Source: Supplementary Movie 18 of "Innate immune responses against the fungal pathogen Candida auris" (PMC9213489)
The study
The authors compare how host cells respond to two yeasts, Candida auris (strain BJCA001) and Candida albicans (strain SC5314), in cell culture and in mice. Part of the work films live fungal cells together with phagocytes (macrophages and neutrophils) from mice and humans.

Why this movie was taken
It is the C. albicans recording with human neutrophils; a separate movie shows C. auris with the same cell type. Neutrophils were isolated from the blood of healthy volunteers and live yeast were added at about one per neutrophil just before imaging. The view is a single greyscale panel, apparently transmitted light, with no fluorescent marker described. Individual cells are not labelled; the strain and cell type come from the movie list only. Images were taken every minute; the printed clock runs from 00:00 to 00:59, which fits hours:minutes and the stated total of 1 h. Scale bar 10 µm.

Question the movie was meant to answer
How do human neutrophils and the fungal cells behave towards each other during an hour together, and are any fungal cells taken up?

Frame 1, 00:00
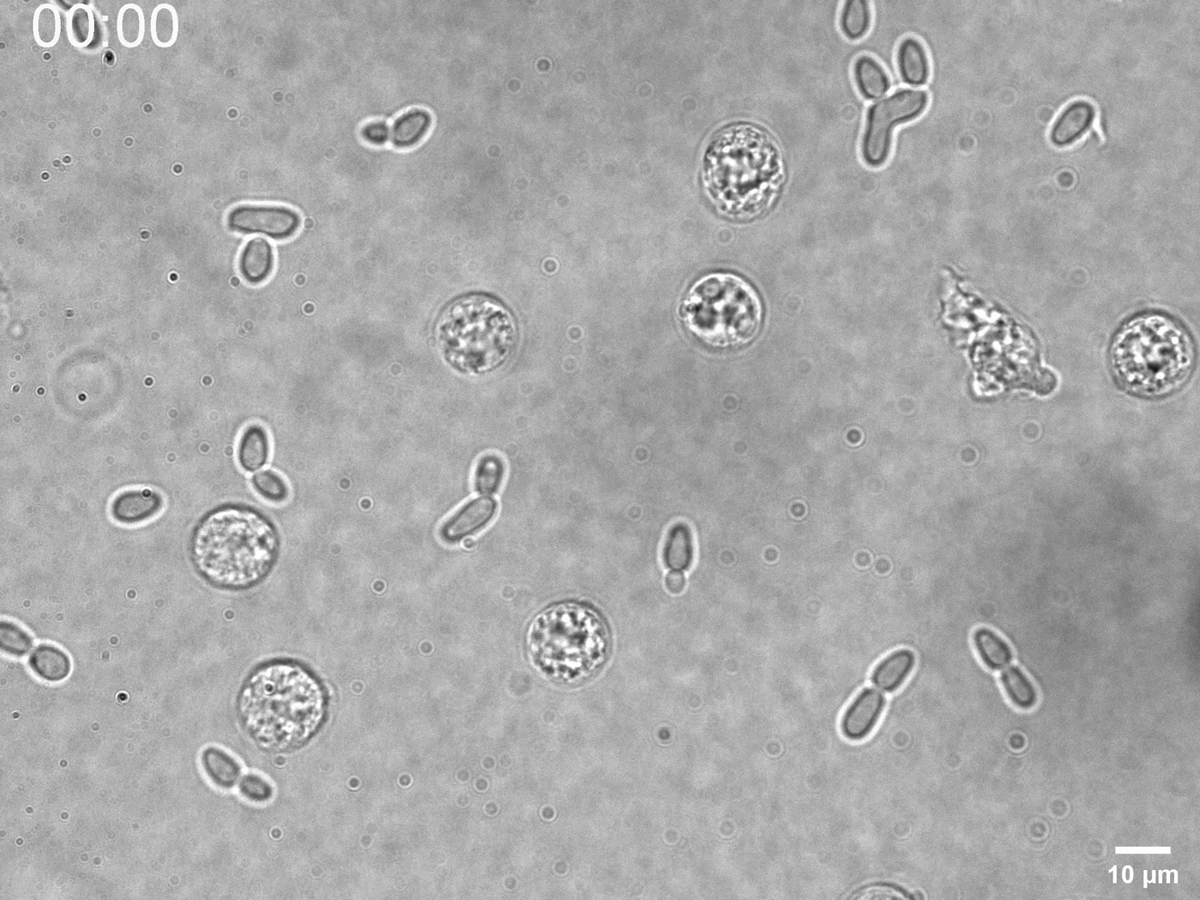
Human neutrophils and budding *Candida albicans* have just been put together, and nearly all the neutrophils still look unstimulated. Neutrophils are short-lived blood phagocytes. They normally crawl by polymerising actin at a leading edge and contracting at the rear, and they recognise fungi through receptors such as CR3, Dectin-1 and, if serum is present, Fc receptors. Membrane then closes around the yeast, and granules and the NADPH oxidase attack it inside the phagosome. *C. albicans* carries an outer mannan layer that partly hides its β-glucan, and in warm, serum-like conditions it can form hyphae that are hard to engulf. The hour will test whether neutrophils find, hold and swallow this yeast.

Most neutrophils are rounded, granule-packed spheres about 15 µm across, without obvious protrusions, as expected of cells newly settled from suspension. One is already irregular and elongated, with a ragged end and a knob at the other, so it is probably polarised and crawling, though a still frame cannot show its direction. The smooth-walled oval fungi are mostly mother-bud pairs, so they were probably dividing when added; a few are elongated, but none has a clear hypha. One pair lies almost against a neutrophil, perhaps by chance, and no neutrophil clearly contains a yeast.

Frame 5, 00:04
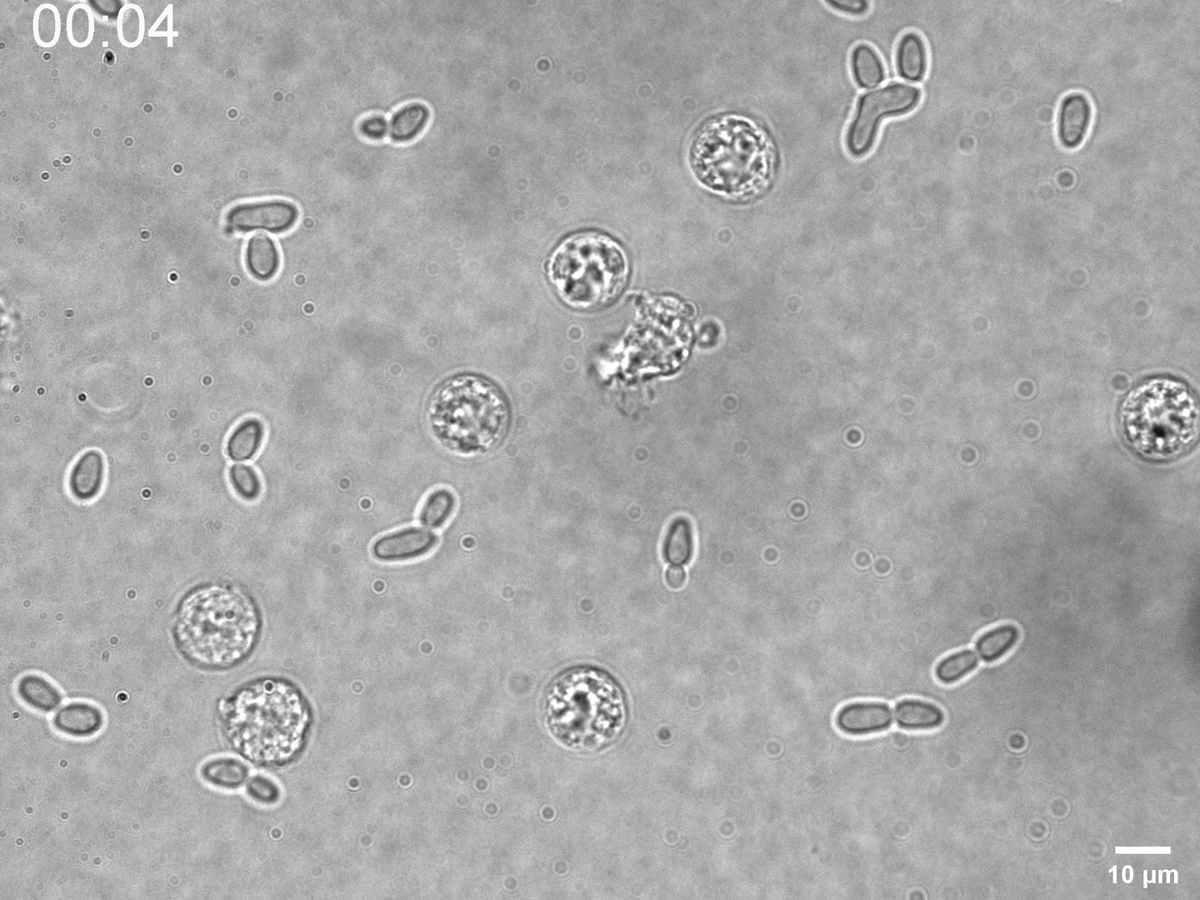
The already polarised neutrophil is crawling, while most of its neighbours are still round. It covers roughly 60 µm in four minutes, about 15 µm/min, a normal speed for this cell type. It travels with its ragged end forward, so that end is probably the actin-driven front and the rounded rear or small knob a myosin-contracted uropod. It meets another neutrophil, not a yeast. That round cell shifts only once touched, so it was probably pushed or dragged, which suggests weak adhesion. Several other round cells and yeast pairs slide or turn without changing shape. *C. albicans* yeast cannot crawl, so this is probably passive drift.

The neutrophil nearest a mother-bud pair now touches it. At 00:02 a small protrusion overlapped the yeast's neck, but by 00:04 both yeast lie outside the cell, whose margin has become uneven. This could be early receptor engagement, though contact alone does not show recognition. There is still no uptake or clear hypha.

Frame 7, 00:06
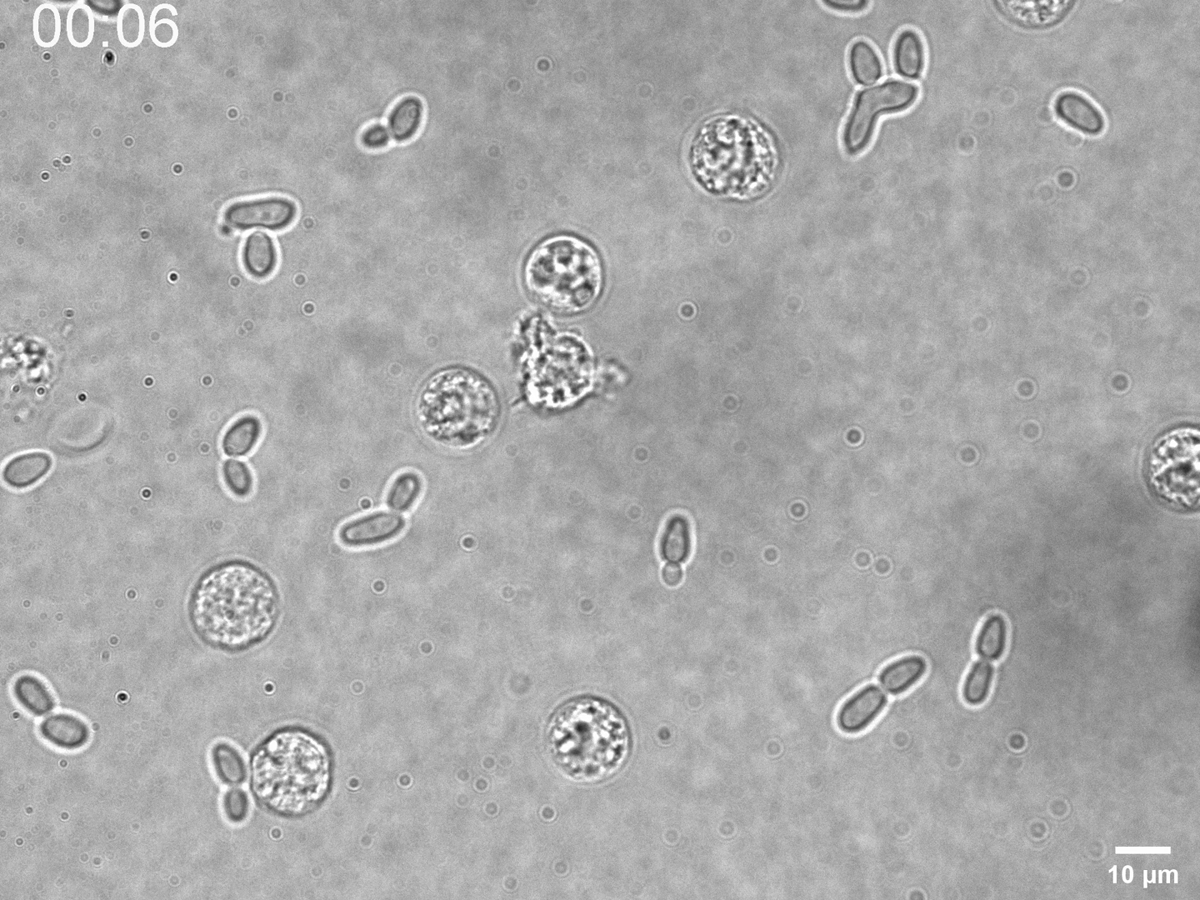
The crawling neutrophil is still exploring other neutrophils rather than fungi. It advances about 17 µm in two minutes, somewhat slower than before, and wedges between two round cells. Its single front has given way to a lumpy, granular lobe beside one neighbour and a thin spike toward the other, with a small knob still trailing. Competing actin-rich protrusions are common when a neutrophil has no strong directional cue or meets an obstacle, so it is probably re-choosing its front.

The neutrophil touching the mother-bud pair has not begun a visible phagocytic cup. At 00:05 its edge reached the bud neck, but by 00:06 it is smooth and round again, with both yeast outside along its flank. The pair has turned as the neutrophil slid past, which suggests a loose or pivoting attachment. The uneven margin noted earlier was therefore transient and weak evidence of engagement.

A patch of loosely packed granules, partly in view at the field's edge since 00:01, shows no continuous outline, front or rear, so it is probably a dying cell or fragment rather than a second crawling neutrophil. The yeast show no clear hyphae.

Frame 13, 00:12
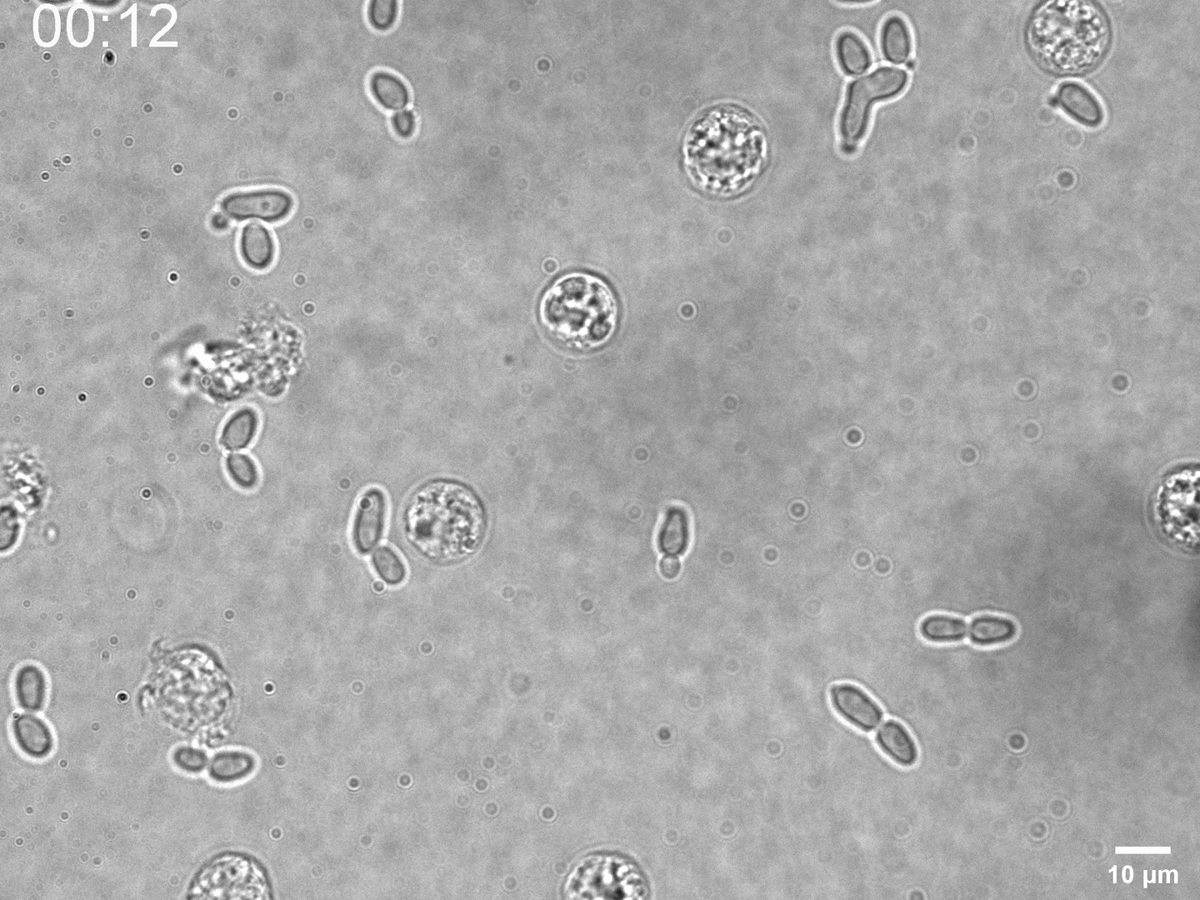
More neutrophils are switching from resting spheres to motile cells, but contact with yeast is still not leading to uptake. The neutrophil that touched the mother-bud pair drifts away by 00:08, leaving both yeast behind, so that attachment was indeed loose. A second, formerly round neutrophil puts out small protrusions from 00:07, ruffles strongly by 00:11, and by 00:12 reaches the same pair with a ragged lower edge. Its activation begins before contact, so soluble fungal cues, neighbour signals or adhesion to the substrate could be the trigger.

The original crawler breaks free of its neighbours, hesitates around 00:08, then resumes with a ragged front and trailing knob, moving about 55 µm in six minutes. It now borders another pair, but its front extends past it, so this may be chance.

Another neutrophil, still round, abuts a single yeast without forming a cup. That yeast and the elongated cell of one cluster show small enlarging outgrowths, probably new buds or very early germ tubes, so the fungus remains growing.

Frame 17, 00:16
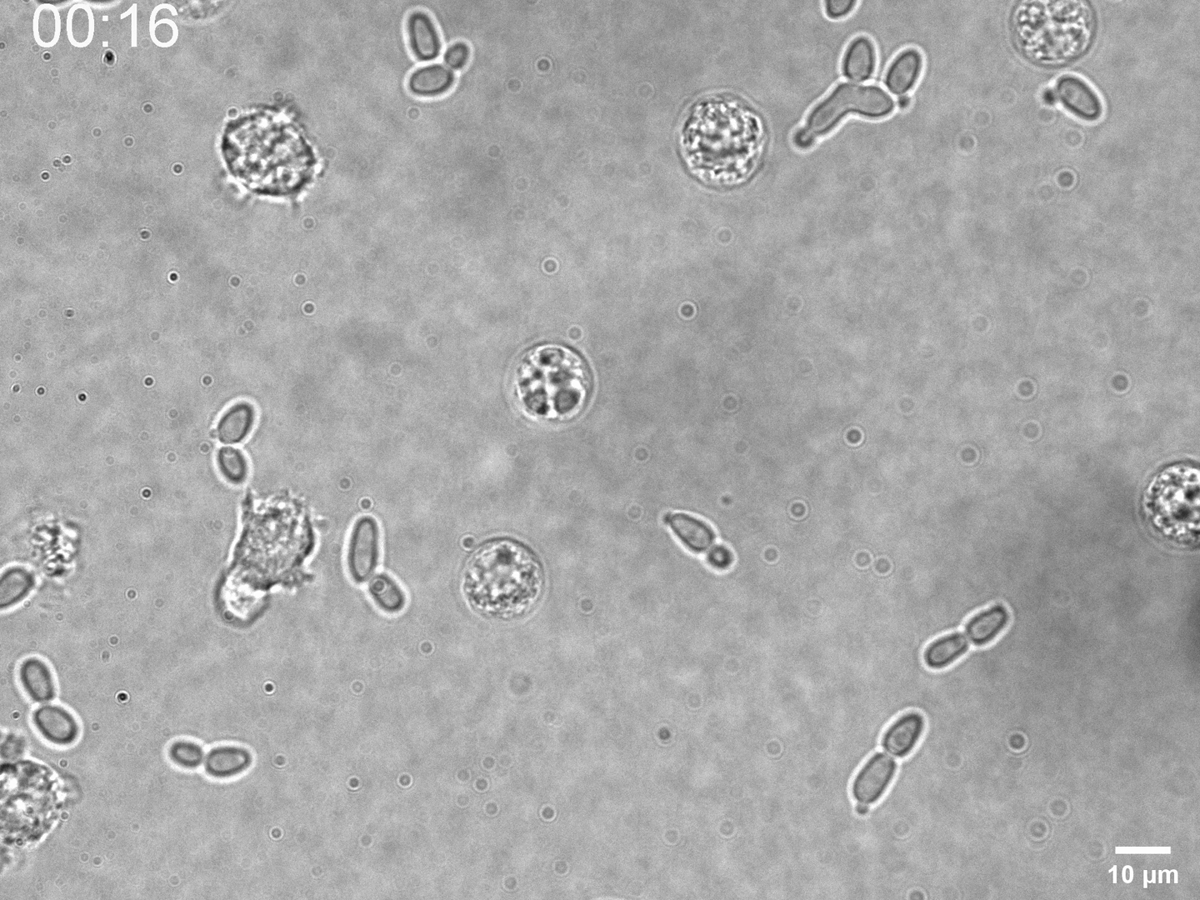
The first probable uptake has now occurred. The original crawler leaves the pair it bordered and reaches the elongated yeast and its partner by 00:13, its front lying over the shorter cell. By 00:14 neither yeast is visible outside the neutrophil, and no drifting cluster accounts for them. The neutrophil then stays put and rounds up with a ruffled, spiky margin, as if actin had shifted from crawling to closing membrane around a large target. Its granules hide any phagosome, so yeast held beneath it cannot be excluded. Engulfment within about a minute would mean that recognition can be quick once an active front meets the fungus.

The second activated neutrophil does the opposite. It stays tethered to its pair by a thin tail at 00:14, pulls free by 00:15, and crawls about 30 µm to touch the next pair, leaving the first intact. Its rear was therefore what stayed attached, perhaps nonspecifically. The other yeast keep budding, without clear hyphae.

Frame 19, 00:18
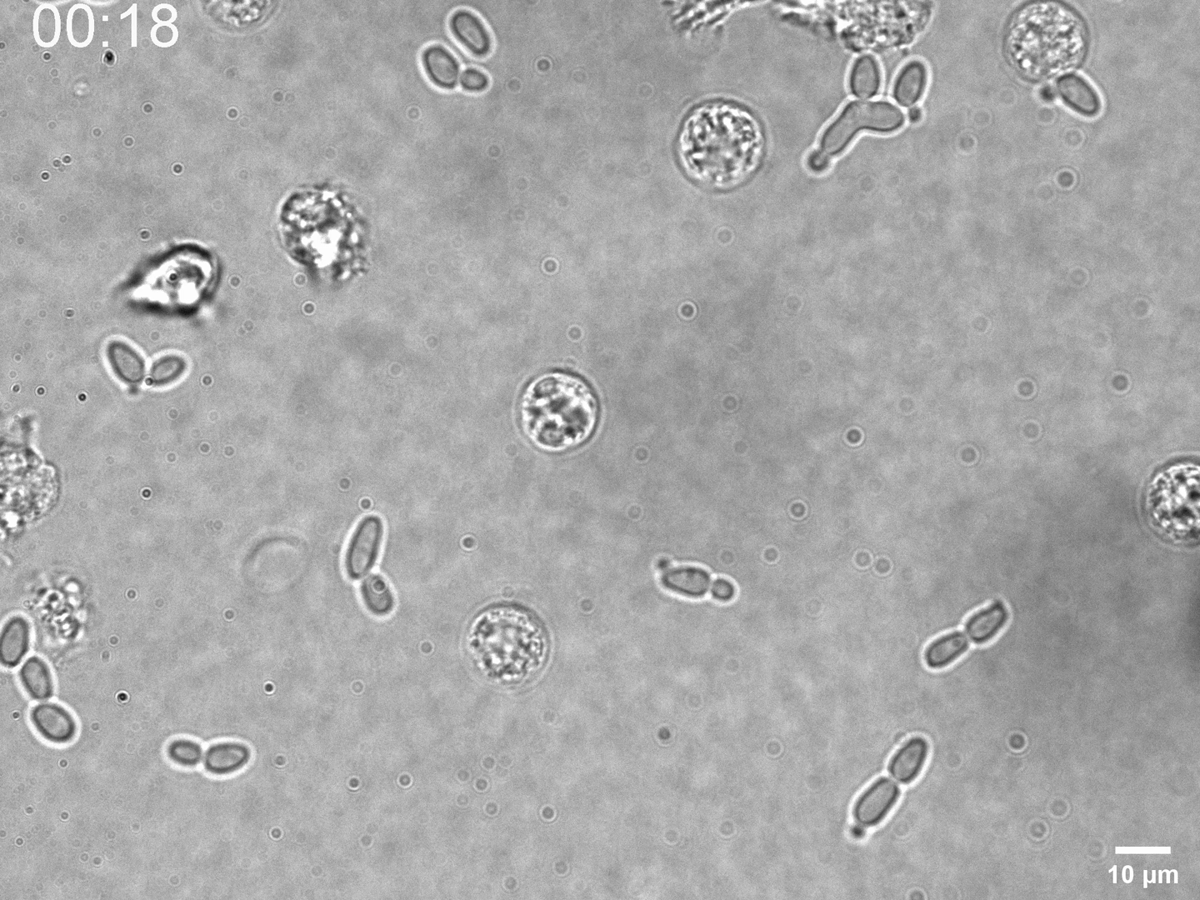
The probable uptake at 00:13–00:14 now looks more convincing. The original crawler has resumed moving, about 17 µm in two minutes with a ragged margin facing its direction of travel, and it leaves no yeast on the spot where it had rounded up. It either holds the fungi inside or carries them along its underside, and it can still rebuild an actin-driven front.

The second neutrophil again handles yeast without swallowing them. By 00:17 it has run about 35 µm in a minute, front ragged and knob trailing, and it sweeps the touched pair some 20 µm with it while the bud neck bends. By 00:18 it has moved on, leaving both yeast outside, and has contracted into a compact, strongly refractile teardrop, probably lifting from the substrate. Contact, even with dragging, is therefore not enough for engulfment.

Another spread neutrophil arrives against the branched yeast cluster, its long ragged protrusions running away from it. The round neutrophil touching a single yeast still forms no cup.

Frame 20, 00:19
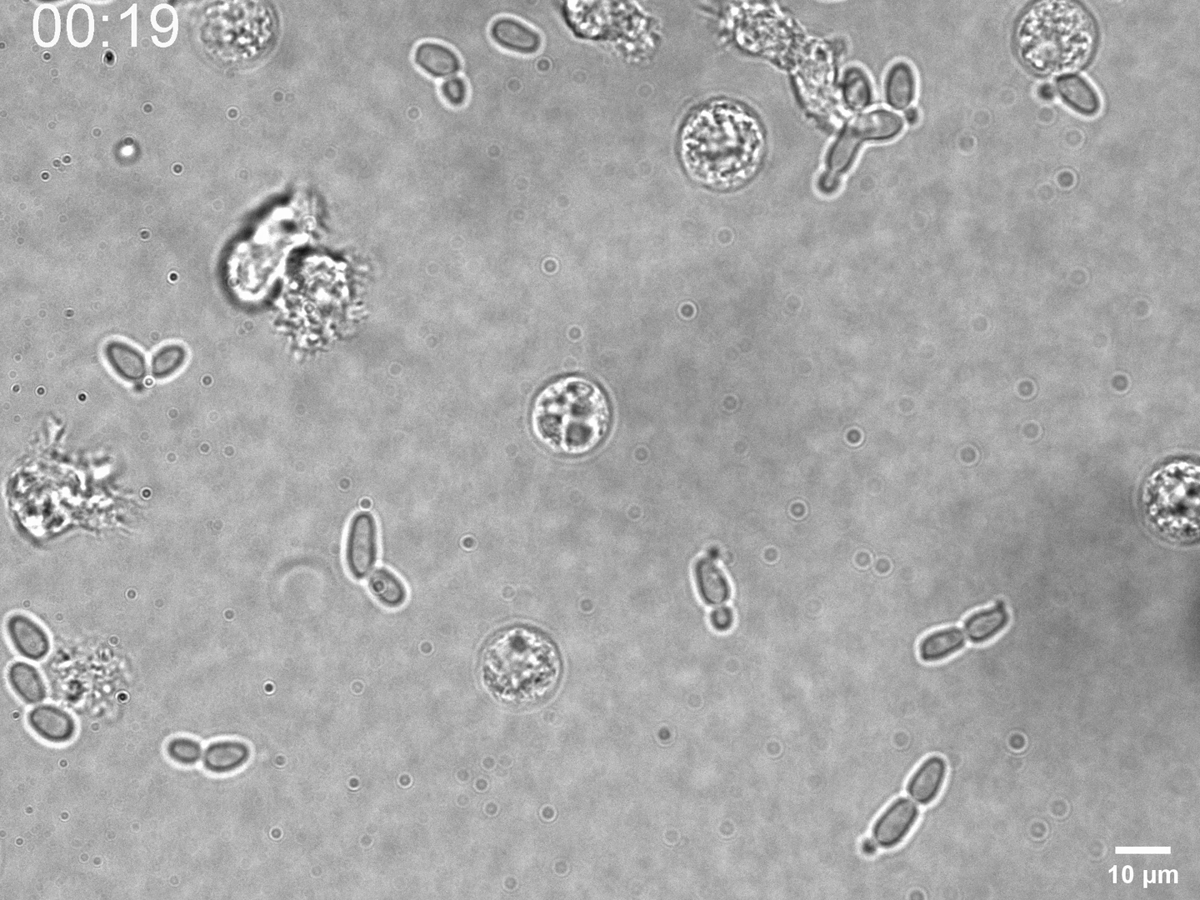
The activated neutrophils are turning toward each other rather than toward nearby yeast. The refractile second neutrophil lengthens and moves about 17 µm in a minute, away from the mother-bud pair it had dragged, and presses against the original crawler. Its compaction was therefore brief, and it had not permanently lost its grip. The crawler has itself advanced about 12 µm with a ragged front. In other work, neutrophils that have met fungi recruit neighbours with leukotriene B4. That could apply to this presumed yeast carrier, but a chance collision fits equally well.

At the branched cluster, a neutrophil's body now lies farther off while a granular lobe runs along the yeast. This is probably a stretched rear still adhering, as the yeast remain outlined outside it. At the opposite edge, another neutrophil pushes into view behind a fringe of thin protrusions.

The central neutrophil shows several dark lobes, probably its segmented nucleus rather than ingested yeast, since it has not been seen meeting any. No new uptake is visible.

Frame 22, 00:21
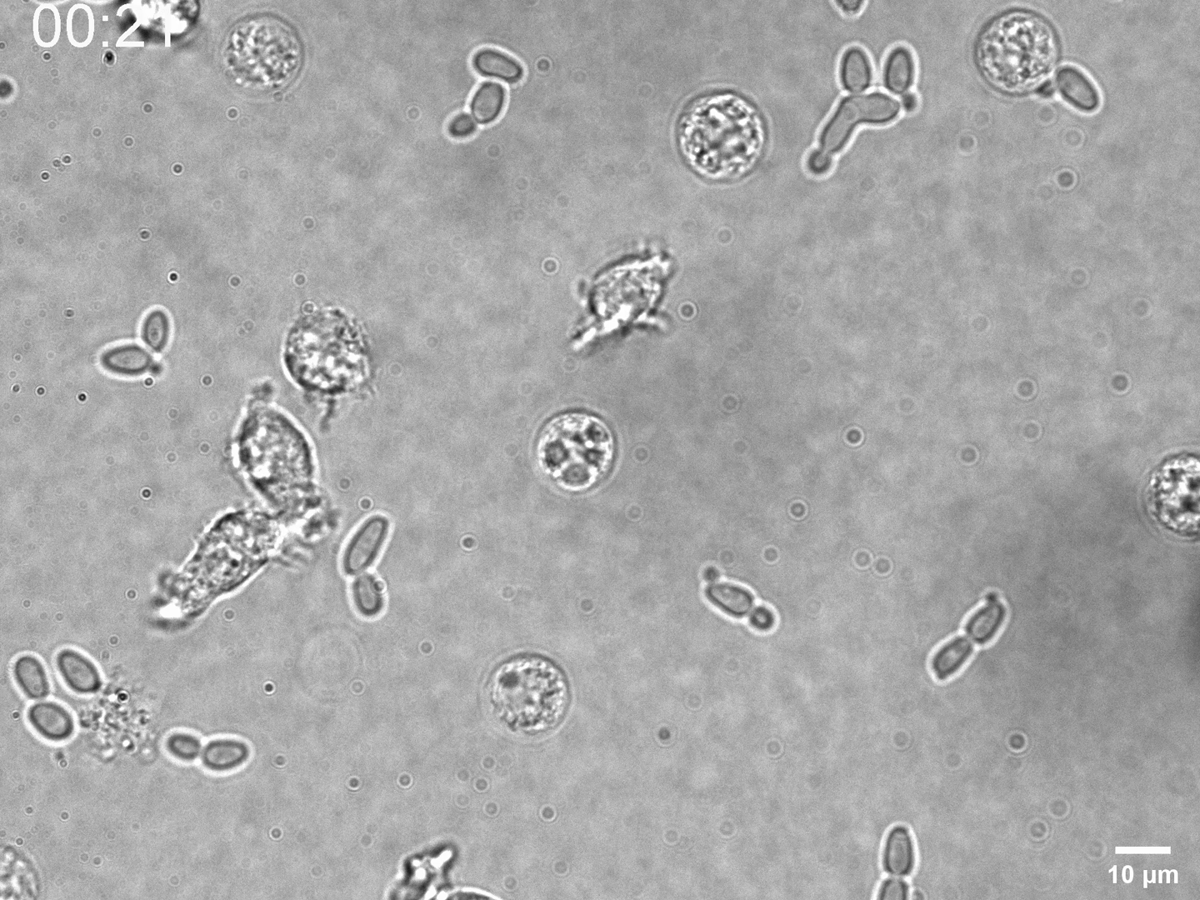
Motile neutrophils are gathering, but still on each other rather than on a yeast. The pressed pair overlaps at 00:20 and separates by 00:21. One cell rounds up with a ruffled edge and a thin process, while the other crawls off. The neutrophil from the opposite edge moves about 17–20 µm each minute, and the two crawlers' ragged fronts meet, small knobs trailing, roughly 5 µm from an elongated mother-bud pair. A second such meeting makes signalling between neutrophils somewhat more plausible, but a shared cue from that pair or chance would also fit. The overlap hides which cell was the presumed yeast carrier, and no phagosome is distinguishable in any of them.

The branched cluster is bare and intact by 00:20, so the lobe lying along it was indeed a temporary attachment. Another neutrophil crawls in from above, about 25 µm per minute, without touching yeast. A flat, granular body beside a yeast trio is thinning and may be a dying neutrophil or fragment. No uptake or clear hypha appears.

